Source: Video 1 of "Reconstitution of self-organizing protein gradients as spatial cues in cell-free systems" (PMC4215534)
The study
The authors put purified E. coli Min proteins, which help place the division site in the bacterium, into microfabricated wells in soft polymer (PDMS) lined with an E. coli lipid membrane, and test how the proteins distribute and what the shape of the well does to this. There are no living cells.

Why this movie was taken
It is part of the tests of compartment length. MinD and MinE (about 1 µM each) are present with ATP in open-topped, flat-bottomed, cell-shaped wells about 10 µm wide; lengths in this experiment ranged from 12 to 245 µm. 10% of MinE carries Alexa 488, so brightness (greyscale) reports MinE; no MinD label is mentioned. One confocal field shows many separate wells at once, with rows of shorter ones above and long ones below. The movie covers about 17 min in 200 frames (about 5 s apart if evenly spaced; no clock is printed). Scale bar 50 µm.

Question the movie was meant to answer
How is MinE distributed over time in compartments of the same width but different length, and does length make a difference?

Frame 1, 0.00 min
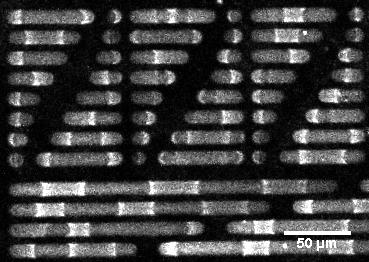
Purified MinD and MinE, working on an E. coli lipid membrane inside cell-shaped wells, are already organised into patterns in this first frame. From other work, MinD binds the membrane cooperatively when it carries ATP and recruits MinE. MinE then stimulates MinD's ATPase, so MinD leaves the membrane, exchanges nucleotide in solution and rebinds where MinE is sparse. In the bacterium this cycle carries the proteins from pole to pole, keeping the division inhibitor MinC, absent here, lowest at mid-cell. The experiment asks how the same reaction fills compartments of equal width but increasing length.

MinE is unevenly distributed in most wells. Many of the shorter wells concentrate it in one zone, often toward one end, while several wells of about 50–65 µm hold it near both ends or in a central band. The longest well, about 245 µm, holds three zones roughly 80 µm apart, so length already seems to set how many fit. Many zones are brightest at their borders, consistent with MinE accumulating at the edge where it strips MinD off, though MinD is not visible here. Wells of similar length differ, probably because each runs at its own phase. A single frame cannot show whether zones oscillate, travel or stand still.

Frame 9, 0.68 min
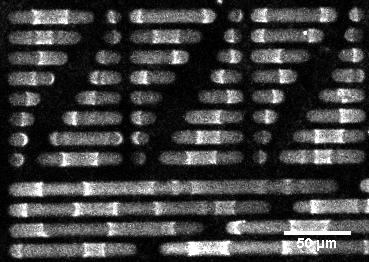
The Min reaction is oscillating, with the zones trading places rather than drifting along the wells. In several wells of about 55–65 µm, MinE zones at both ends shrink toward the poles as a zone forms across the middle, while others switch from centre to ends. These opposite swaps support the earlier guess that each well keeps its own phase. Many shorter wells alternate end to end. In the longest well, zones collapse from both borders and MinE fills former gaps, like several oscillators in series.

Each zone shrinks steadily behind its bright MinE border, at about 0.2–0.25 µm/s in wells of 55–65 µm but 0.3–0.4 µm/s in the 145 and 245 µm wells. The replacement zone emerges broadly, before the old one has quite gone, and then narrows. Probably MinE strips MinD inward from the border, and freed MinD recharges with ATP in solution and rebinds where MinE has been cleared. Borders move faster in wells whose zones are wider, so the local reaction already seems to depend on how far apart the zones are.

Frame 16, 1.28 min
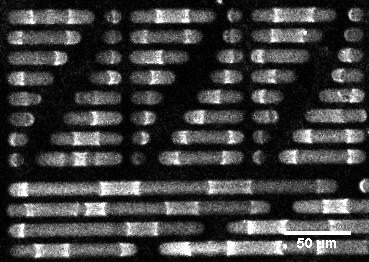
The Min reaction fits a whole number of half-waves into each well, and the step in that number is now readable. Wells up to about 45 µm still alternate end to end, whereas wells of about 52 µm and more swap between both ends and the centre. MinE spacing stretches between steps: roughly 95 and 145 µm wells both hold a polar zone and one interior zone, about 62 and 99 µm apart. The longest well has settled into two interior zones plus half-zones at both poles, about 82 µm apart. In other work, MinD in longer bacteria also forms standing waves with more nodes (PMC3854456).

MinE gathers slowly and leaves fast. A new zone starts faint, brightens for more than a minute as its borders close, and loses its MinE within about 10 s once they meet, as in the 95 µm well at about 0.94 min. A model of the reaction gives the same shape, because MinE follows MinD, stays on the membrane after ejecting it and piles up at the retreating edge (PMC3854456). In the roughly 195 µm well the near end switches first and the far zone last, about 30 s later, so neighbouring segments are coupled only loosely, probably through proteins diffusing in the solution.

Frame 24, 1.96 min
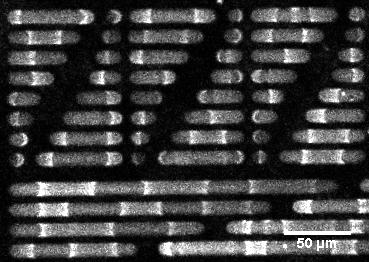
The Min reaction has completed another half-cycle in the long wells, and the number of half-waves sets the symmetry of the swap. Wells of about 95 and 145 µm hold three half-waves, so their MinE pattern flips end for end: the polar zone vanishes at one end and reappears at the other. The roughly 195 and 245 µm wells now each hold three interior zones, spaced about 65 and 81 µm. They share six half-waves, stretched to fit, and the longest well is back to its opening arrangement, filling what were gaps.

The handover is staggered within each of the two longest wells. One end switches while zones farther along keep narrowing, and these switch some 10–30 s later. Each segment probably finishes stripping its own MinD, with borders still closing at roughly 0.25–0.4 µm/s, while exchange through the solution keeps neighbours in opposite phase without forcing simultaneous switching.

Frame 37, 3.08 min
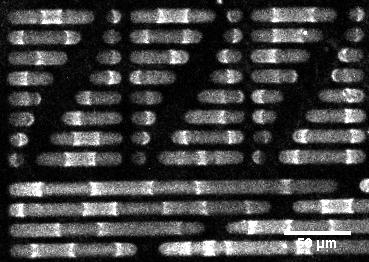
The Min reaction passes through its next half-cycle, and the same half-wave numbers return. The roughly 95 and 145 µm wells flip MinE end for end again. The 195 µm well trades three interior zones for two, about 63 µm apart, plus both poles. In the longest well the handover runs along its length: the first zone gives way, the middle one follows about 10 s later, and the third still persists as a narrow remnant. This repeated stagger supports loose coupling between neighbouring segments.

MinE borders close at about 0.35–0.4 µm/s in the 145 µm well, but only about 0.2 µm/s in central zones of 55–65 µm wells. A stretched half-wave thus retreats faster, probably because freed proteins have a larger cleared membrane to bind. The faster retreat only partly offsets the extra distance: the 145 µm well needs about 1.3 min for a half-cycle, 65 µm wells about 1 min. Wells near 45 µm still alternate end to end, the new zone appearing broad and then narrowing toward its pole.

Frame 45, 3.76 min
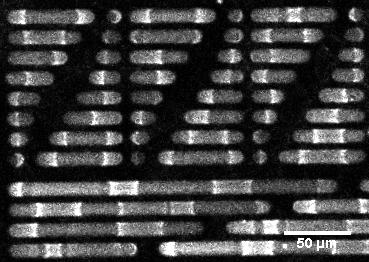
The Min reaction is in mid-stroke in most long wells. The longest, 145 and 95 µm wells keep their zone arrangement and only narrow it, whereas the roughly 195 µm well hands over in sequence. There the first pole empties, the next zone collapses about 10–20 s later, and a third persists as a remnant while the far pole keeps its half-zone. The new domain spreads almost up to that remnant, leaving a thin dark band. Probably residual MinE at the old border clears any MinD that lands there.

The 95 and 145 µm wells test the stretched half-wave idea, since they hold the same number: borders close at about 0.2 versus 0.3–0.4 µm/s, roughly in proportion to length, which supports it. Wells of 55–65 µm swap between centre and ends again. Their two ends refill within about 5 s of each other even while a central remnant survives, so over this distance both ends stay in step, unlike the segments of the 195 µm well.

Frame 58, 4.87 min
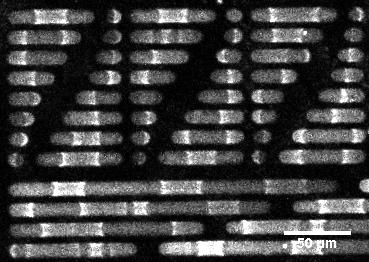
The Min reaction keeps nearly the same tempo in wells of 65 and 95 µm, whose half-waves are equally long, about 32 µm. In one well of about 65 µm, MinE leaves the centre, occupies both ends and returns to the centre. In the 95 µm well it flips to the mirror-image pattern and narrows almost to the next flip. Both half-cycles last about 1 min, so a full cycle takes roughly 2 min. The 145 µm well, with half-waves near 48 µm, also flips but needs about 1.4 min per half-cycle, although its borders close at 0.3–0.35 µm/s against 0.2 in a 65 µm well. Half-wave length rather than well length appears to set tempo.

The roughly 195 µm well hands over from the near end to the far pole, which empties last, about 40 s after the near pole. The next handover has already begun at the first interior zone while a remnant persists near mid-well. New MinE domains stop beside successive remnants, so the dark gap recurs, as expected if residual MinE clears arriving MinD. The longest well again switches in sequence, ending with three interior zones.

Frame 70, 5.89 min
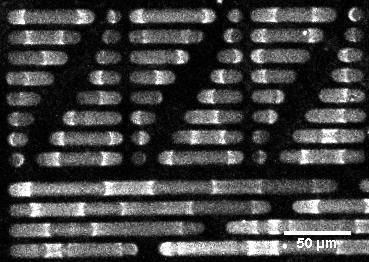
The Min reaction is losing a half-wave in the roughly 195 µm well, so a given length does not dictate one fixed number. The 1.96 min note counted six half-waves there. The loss starts as a delay along the well: in one handover the first interior zone gives way at about 4.6 min, the middle one at 5.0 and the last at 5.3. The domain that fills beyond the middle remnant then fails to form a sharp near border. When the neighbouring zone collapses near 5.8 min, MinE fills the ground between and the two domains become one broad zone. MinE now leaves the first pole empty and holds two interior zones about 74 µm apart plus the far pole, as expected for five half-waves of about 39 µm. Neighbouring domains probably fell far enough out of step to merge their territory.

The longest well keeps six half-waves. Its three interior zones collapse in order, about 10–15 s apart, giving two interior zones plus both poles. The 95 and 145 µm wells flip end for end again, with borders closing at about 0.3 µm/s in the latter, against 0.2 in a 65 µm well, so stretched half-waves still retreat faster.

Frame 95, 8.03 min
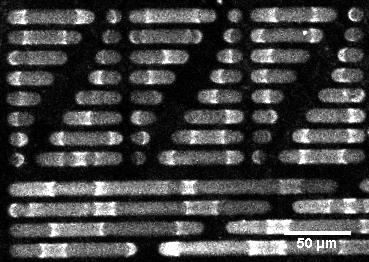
The Min reaction's tempo tracks the length of its half-waves and is slowing in every class of well. Wells of about 54–65 µm, with half-waves of roughly 27–32 µm, now return to almost the same MinE arrangement after about 1.8–2.3 min. A 44 µm end-to-end alternator and the 145 µm well, with half-waves of about 44–48 µm, need roughly 1.4–1.5 min for half a cycle. First cycles in these 54–65 µm wells took 1.5–2.1 min. Total MinE brightness has not fallen, so bleaching does not explain the slowing; changing ATP, active protein or solution conditions in the open wells might. Borders in the 145 µm well close faster, at about 0.3 µm/s against 0.2 in a 65 µm well, but not enough to offset the longer stretch of MinD to be stripped, probably the slow step.

The 195 µm well keeps five half-waves. MinE swaps to the mirror image, leaving the far pole and occupying the near pole plus two interior zones about 72 µm apart. The near pole gives way first. The longest well fills three interior zones, then begins its next handover at the near end while two remnants persist.

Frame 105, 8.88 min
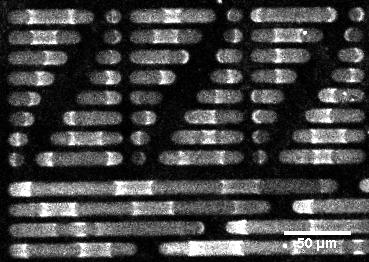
The Min reaction again hands over as a phase sweep from the near to the far end in both longest wells. In the longest, MinE holds the near pole first, then fills a first interior zone, a second about 15 s later and the far pole about 15 s after that. This leaves two interior zones about 80 µm apart plus both poles, so six half-waves persist. The roughly 195 µm well repeats this order and flips to the mirror image, with two interior zones about 71 µm apart plus the far pole, keeping five. In the longest well the far domains are dimmest, as in every earlier half-cycle: its last quarter has averaged about half the MinE signal of its first. That end probably holds less MinE, since protein mixes slowly along such a length; membrane or depth differences are also possible.

The 95 µm well flips early in the interval. The 145 µm well spends it stripping one zone, its borders closing at about 0.3 µm/s, and only now begins to refill beside the remnant. This supports the slower tempo of stretched half-waves, with MinD removal probably limiting.

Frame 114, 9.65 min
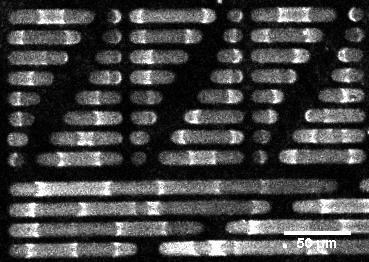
The Min reaction hands over from near to far in the roughly 195 µm well, but almost at once in the longest. In the longest, the near pole, both interior zones and the far pole all give way within about 10 s, near 9.4–9.6 min, and MinE fills three interior gaps, the farthest still faint. Earlier sweeps took 15–25 s, so its near end is losing its lead. The roughly 195 µm well is caught mid-handover: the near pole and first interior zone have filled, the second survives as a remnant, and the far pole keeps its MinE. The new domain again stops short of that remnant, leaving the dark gap expected if residual MinE clears arriving MinD.

The length of the half-wave, rather than of the well, seems to set border speed. A 44 µm end-to-end alternator, with one half-wave, closes its border at about 0.25 µm/s, near the 0.3 of the 145 µm well, whose three half-waves are each about 48 µm. A central zone in a 53 µm well, with half-waves near 27 µm, retreats at only about 0.15. This fits the idea that each border probably responds to how much cleared membrane nearby can recapture freed MinD.

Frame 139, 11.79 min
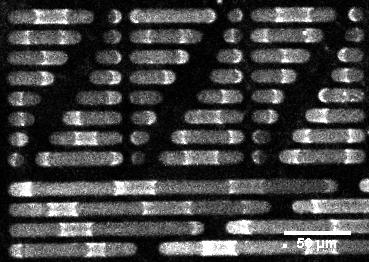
The Min reaction goes through one handover in most of the longer wells, and the half-wave numbers hold. In the longest, three interior MinE zones narrow at about 0.2–0.3 µm/s per border, slowest at the far end, and all three collapse within about 5 s at 10.9 min. The near pole refills while all three remnants persist, leaving two interior zones about 83 µm apart plus both poles. The roughly 195 µm well again flips, with its near pole empty, two interior zones and a faint far domain; its far interior zone now trails the near pole by about 50 s. The 95 and 145 µm wells also flip end for end.

In the longest well the far zone stays faint even after narrowing for about a minute, which fits a lasting shortage of MinE there.

Some wells near 15 µm swap their polar MinE crescent after roughly 1 min, not much faster than wells with half-waves near 30 µm. Tempo therefore probably stops shortening at small lengths, perhaps limited by the MinD–MinE cycle itself. Among these small wells, the dimmer ones cycle more slowly, as expected if less MinE strips MinD more slowly; a model predicts longer periods with less MinE (PMC3854456).

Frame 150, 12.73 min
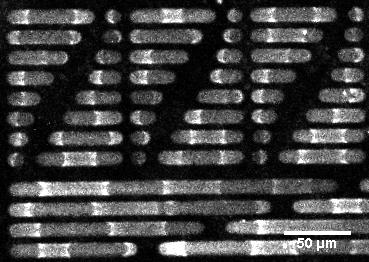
The Min reaction makes another handover in the long wells. The two longest have returned to the handover seen at 9.65 min, so with half-waves near 40 µm a full cycle now takes nearly 3 min. Half-wave length alone does not explain this, since the longest well cycled in about 2.2–2.4 min at the start; the general slowing adds to it. In the longest, the far pole empties first, at about 12.05 min, and the near pole and both interior zones follow together about 15 s later, leaving three interior MinE zones. The early lead of the near end is gone. The roughly 195 µm well still has a second-zone remnant. The 95 and 145 µm wells flip end for end.

In the 145 and 195 µm wells, new domains rose on both sides of a shrinking remnant, with a dark gap at each border. This symmetry strengthens the idea that residual MinE clears arriving MinD.

The longest well's far zone is faint again after switching position, while other wells nearby stay bright. This supports a lasting shortage of MinE there rather than uneven illumination.

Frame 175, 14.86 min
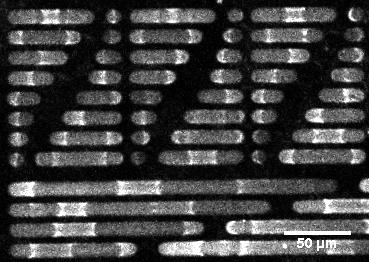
The Min reaction in the longest well is losing its standing pattern in the faint far half. The third zone now collapses first, at about 13.6 min, some 15 s before the others, whose remnants are about 90 µm apart. The halves have drifted out of step: the first zone's last cycle took about 3.0 min and the third's about 2.7, against 2.2 and 2.4 at the start. MinE then holds the near pole and an interior zone about 97 µm away. The faint domain beyond has a sharp border only on its near side, which moves toward the far pole at about 0.35 µm/s. It behaves more like a travelling front than a zone closing from both sides, so half-waves there cannot be counted.

The roughly 195 µm well shows growing lag: the near pole empties by 13.5 min and the first interior zone by 13.9, while the last remnant persists until about 14.6 and the far pole remains unfilled. A new domain also fills beside that remnant without a sharp near border. Both features preceded its earlier half-wave loss.

Wells of 54 and 95 µm nearly complete a full cycle, whereas the 145 µm well only flips. Alternators near 44 µm need about 1.4–1.7 min per swap, against 1.1–1.3 at the start.

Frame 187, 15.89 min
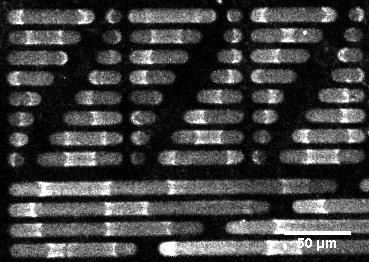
The Min reaction carries a travelling MinE front through the far half of the longest well, while its near half still swaps in place. The near pole and first interior zone give way by about 15.5 min, and MinE refills a zone centred about 50 µm from the near pole and another starting about 115–120 µm along. The front beyond moves steadily from about 173 to 205 µm, at roughly 0.5 µm/s, with depleted membrane behind it and faint MinE ahead. Such an edge suits a travelling Min wave, where MinE peaks at the trailing edge (PMC3854456). The near half alone has a spacing that fits half-waves of about 49 µm.

The roughly 195 µm well is losing another half-wave by the same merger as before. Its first zone vanishes near 15.2 min, and MinE refilling beside it joins the delayed mid-well domain, leaving one interior zone about 88 µm along plus the near pole. The far border of that merged domain retreats at about 0.5 µm/s, against 0.15–0.2 in a 65 µm well, probably because wide cleared membrane recaptures freed protein. A faint border is also moving inward from the far end. Together this hints at four half-waves.

The 145 µm well flips cleanly, its far pole and interior remnant emptying almost together. The 95 µm well is mid-flip.

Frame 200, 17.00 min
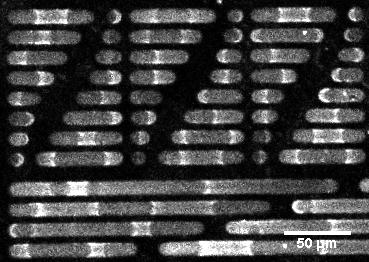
The Min reaction in the roughly 195 µm well completes a handover that supports four half-waves. MinE leaves the interior zone by about 16.7 min and the near pole by 16.8, then holds two interior zones about 85 µm apart with both poles without a MinE border. The second zone sits nearer the centre than an even fit would place it, because its far border has swept in from the far end at about 0.4 µm/s, faster than its near border has moved.

In the longest well the far half now carries travelling fronts. The first dims near 220 µm at about 16.3 min but continues and reaches the far pole by 17.0. A second follows about 90 µm behind, its near border moving from about 122 to 147 µm at 0.35 µm/s, while the MinE ahead of it fades gradually toward the far end with no equally sharp far border. The near half still closes a zone from both sides, about 50 µm along. One half-wave number no longer describes the whole well.

The 145 µm well mostly strips MinD, borders closing at 0.2–0.3 µm/s, while the 95 µm well finishes its flip and narrows. Wells of 65 µm swap centre and ends. Length thus sets the range of patterns, while loss of phase or protein probably lets long wells change half-wave number or form travelling fronts.

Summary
Purified MinD and MinE formed self-sustained oscillations on the membrane, with MinE zones repeatedly disappearing and reforming elsewhere for 17 min. From other work, ATP-bound MinD binds the membrane and recruits MinE, which then ejects it and peaks where MinD is being lost (PMC3854456). Consistent with this, MinE-bright borders closed on each zone at about 0.15–0.5 µm/s. MinE brightened slowly inside a zone for over a minute and left within about 10 s when the borders met.

By 1.28 min, wells up to about 45 µm alternated end to end, while wells of about 52–65 µm swapped between centre and both ends. Wells of about 95 and 145 µm held three half-waves and flipped end for end. The roughly 195 and 245 µm wells held six by 1.96 min and switched in sequence along their length.

Almost every well slowed, typical periods rising from about 1.9 to 2.6 min without loss of total MinE signal. The 195 µm well dropped to five half-waves near 5.89 min and probably four by 17.00 min. From about 14 min the faint far half of the longest well replaced its standing zones with fronts travelling toward the far pole.

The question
Length does make a difference at constant width. Short wells keep one zone alternating between ends, and longer wells add half-waves that behave like oscillators in series. At 3.08 and 8.03 min, centre-or-ends patterns in 54–65 µm wells can be compared with multiple zones in the longest wells. The full sequence established the swaps. Number is not strictly proportional to length: 95 and 145 µm wells share three half-waves, and the two longest changed theirs (compare 3.08 with 17.00 min).

The movie answers clearly for wells of about 12–65 µm and partly for the longest, which are few. Even the roundest wells alternate mainly along one steady axis. Averaged over time, MinE is fairly even along wells of about 20–65 µm apart from their ends, where blur at the curved edge confuses the reading. MinD is unseen.

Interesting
1. The longest wells change pattern without changing length. In the 195 µm well a lag along the well grew before each half-wave loss, and a delayed domain then merged with its neighbour. In the longest, far and near halves drifted out of step before fronts began to travel. Differing local tempo, perhaps from uneven protein, may cause both. I am confident of the mergers and the fronts, less so of the cause. Replicate long wells, with MinE added locally or total protein varied, would test this.

2. Borders retreat faster in longer half-waves, yet those half-waves still cycle more slowly (about 2.0 min near 30 µm against 2.5 near 45 µm early on, 2.6 against 3.2 late). MinD removal may limit tempo, while cleared membrane recaptures freed protein. I am confident of the trend and unsure of the mechanism. Labelled MinD, and MinE mutants that stimulate ATPase weakly, would test it.

3. The reaction slows everywhere, borders included, and among wells of 10–16 µm the dimmer ones run slower. A dim well of about 24 µm still alternates end to end, its period rising from about 1.7 to 2.8 min. A model predicts longer periods with less MinE (PMC3854456), but falling ATP, loss of active protein or changing solution could also slow the cycle. I am sure of the slowing, not its cause. Adding ATP or MinE late in a run would separate these.

